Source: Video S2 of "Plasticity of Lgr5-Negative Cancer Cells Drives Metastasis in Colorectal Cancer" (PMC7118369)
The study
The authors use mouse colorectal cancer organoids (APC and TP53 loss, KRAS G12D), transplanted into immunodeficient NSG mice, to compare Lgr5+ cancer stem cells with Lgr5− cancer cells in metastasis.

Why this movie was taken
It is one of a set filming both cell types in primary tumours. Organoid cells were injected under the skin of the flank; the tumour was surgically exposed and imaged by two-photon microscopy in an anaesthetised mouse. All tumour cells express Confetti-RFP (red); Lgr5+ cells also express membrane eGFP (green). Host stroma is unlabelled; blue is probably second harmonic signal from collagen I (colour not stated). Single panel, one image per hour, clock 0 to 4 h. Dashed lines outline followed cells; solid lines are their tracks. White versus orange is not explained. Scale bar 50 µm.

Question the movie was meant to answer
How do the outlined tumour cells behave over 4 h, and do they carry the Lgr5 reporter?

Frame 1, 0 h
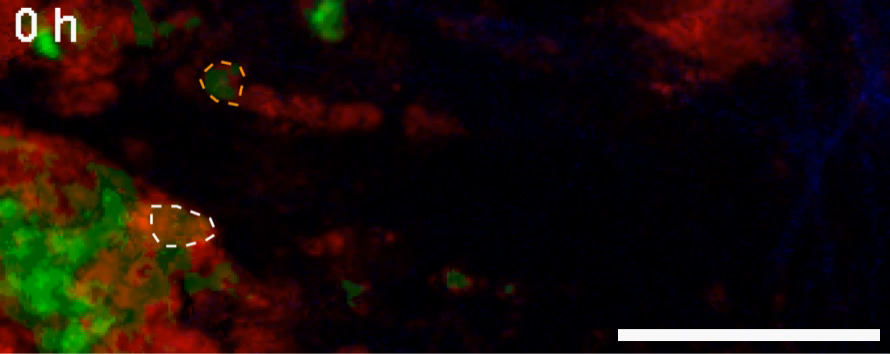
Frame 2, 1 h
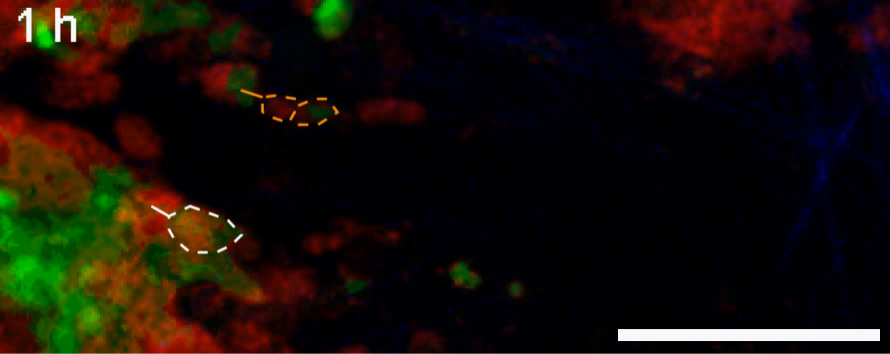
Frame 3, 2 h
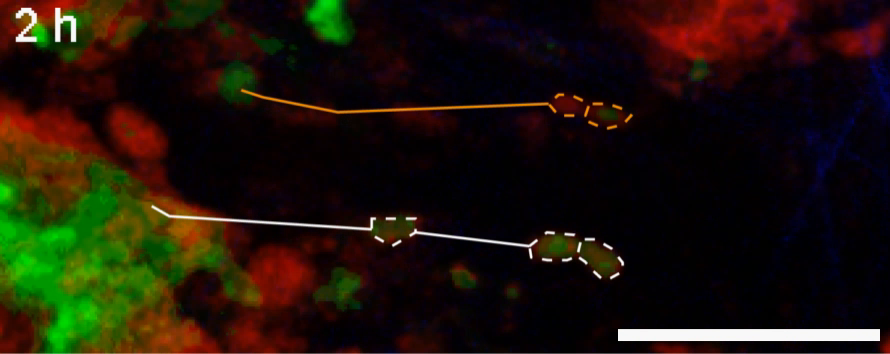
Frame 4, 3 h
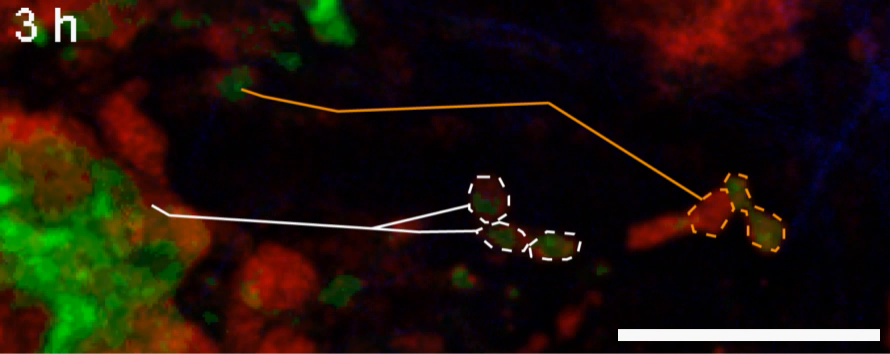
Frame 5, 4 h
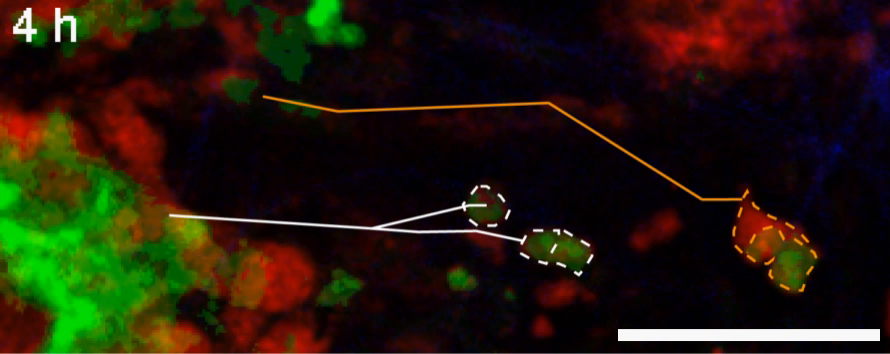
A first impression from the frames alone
Two separate groups make their long jump in the same hour, in the same direction. Frames: between 1 and 2 h the orange pair is redrawn about 55 µm farther on, and the white cells appear about 35-75 µm beyond the white border cell. The two paths are nearly parallel and roughly 25 µm apart. Before this the white cell advanced only about 5 µm, and most later steps are much shorter, while eGFP-positive fragments near the white path hold position. Inference: two independently crawling groups would not be expected to speed up together. A shared cause is more likely: a focal change that revealed cells already there, tissue pressure or interstitial flow acting on loose cells, or release into a common low-resistance channel. In the same hour the RFP strand fades and a round RFP cell appears, which favours refocusing, but this does not exclude a real burst.

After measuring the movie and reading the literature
Shared cell "jump" may be a linking error
Two groups of tumour cells seem to leap forward in the same hour, but for the one group that can be checked in an unmarked copy of the recording, cell bodies are still where the group supposedly left, so the leap may join different cells.

The decisive test, following each cell through depth at minute intervals, cannot be run on these hourly single-plane images, so the cause stays untested.

The movie asks whether outlined tumour cells leave a colorectal tumour nest and carry the Lgr5 reporter. As drawn, both marked groups (2 of 2) move farthest between 1 and 2 h: orange about 56 µm, white about 60 µm on average, both to the right. Drift does not explain this, since landmarks shift less than 1 µm. Four of five positions occupied at 2 h are dark at 1 h; the fifth lies beside an existing RFP strand. New cells really do appear in that hour.

Whether they are the same cells is another matter. Video mmc5 contains the upper lane without drawn lines and matches this movie at r about 0.93. There, both red bodies seen at 1 h (2 of 2) have counterparts at 2 h: the trailing one in place, the leading one about 9 µm on by that movie's bar. The outlined orange cells are extra bodies farther ahead. In the lower lane no such copy exists; the source site stays filled and double-labelled and one start becomes three cells, which is weaker because neighbours could fill the gap.

Evidence runs the other way too. The orange pair keeps its red-rear, green-front pattern, and the green patch leaves the trailing body at 2 and 3 h, although a green patch is back there at 4 h. Background red rises and the upper collagen bundle sharpens, as in refocusing, but the collagen crossing and green puncta barely change. The Methods say depth was corrected manually each hour. I favour wrongly linked cells at about 60%, with real fast migration next.

The first reader's refocusing option is therefore possible, not shown, and pressure or flow has no direct support. Two groups would share a peak hour by chance one time in four. Orange makes another long step while white hardly moves, and ROI1 in the same field (Fig 2B) peaks in other hours. One chain in mmc4 does lengthen most in 1-2 h by eye, but it is a single group.

The paper plots hourly steps up to about 80 µm (Fig S2A) and this field's tracks (Fig 2D); the passages read do not discuss synchrony or linking. Scale bars of the two overlapping videos disagree by about 1.35-fold. This is a caution about one hourly track, not new biology.

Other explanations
1. Real fast migration that happened to peak in the same hour (about 27%). For: 4 of 5 destinations dark at 1 h; orange colour pattern kept; paper plots hourly steps up to about 80 µm (Fig S2A); chance coincidence p = 0.25. Against: 2 of 2 orange-lane bodies have counterparts at 2 h.
2. Shared physical drive such as pressure, flow or a common channel (about 9%). For: same direction and hour; mmc4's chain also lengthens in 1-2 h by eye, although nothing shows it shares the cause. Against: puncta beside the white lane and the leading RFP body do not jump; orange jumps again alone in 2-3 h; ROI1 in the same field does not peak in 1-2 h. No flow or pressure marker exists, so untested.
3. Pure display or gain change (about 3%). Against: destinations 0 at 1 h and far above background at 2 h.
4. Rigid drift (about 1%). Against: <1 µm landmark shift.

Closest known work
PMC7118369 (opened): nearest; same data, reports fast migratory events and plots hourly steps; does not test synchrony or linking. What is left beyond it is only a caution about one track in one movie.
PMC8234170 (passages opened): fast single-cell streaming, 1.2 µm/min on 1D fibres in vitro. Same: speed could cover 60-80 µm in an hour. Differs: breast carcinoma, continuous tracking, no synchronous hourly jump.
PMC11026456 (not opened, search opening only): LGR5+ colorectal cells move slower in vitro.
Keyword searches returned nothing closer; not exhaustive.

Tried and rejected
Automatic outline extraction failed, so positions were read by hand. The destination measurement in a check had a 27 px vertical offset and is replaced by a check. The mosaic and matches in checks used the drawn scale bars and are wrong; a check fits the scale freely (r 0.93 against 0.64). mmc2 could not be registered securely to mmc5 (r <=0.82, scale unstable), so its place in the field rests on Fig 2B. A merged blob made the 2 h white-lane segmentation unusable. My first draft put the linking error at 75% for both groups; lowered because only 1 of 2 groups is testable and its colour pattern argues the other way.

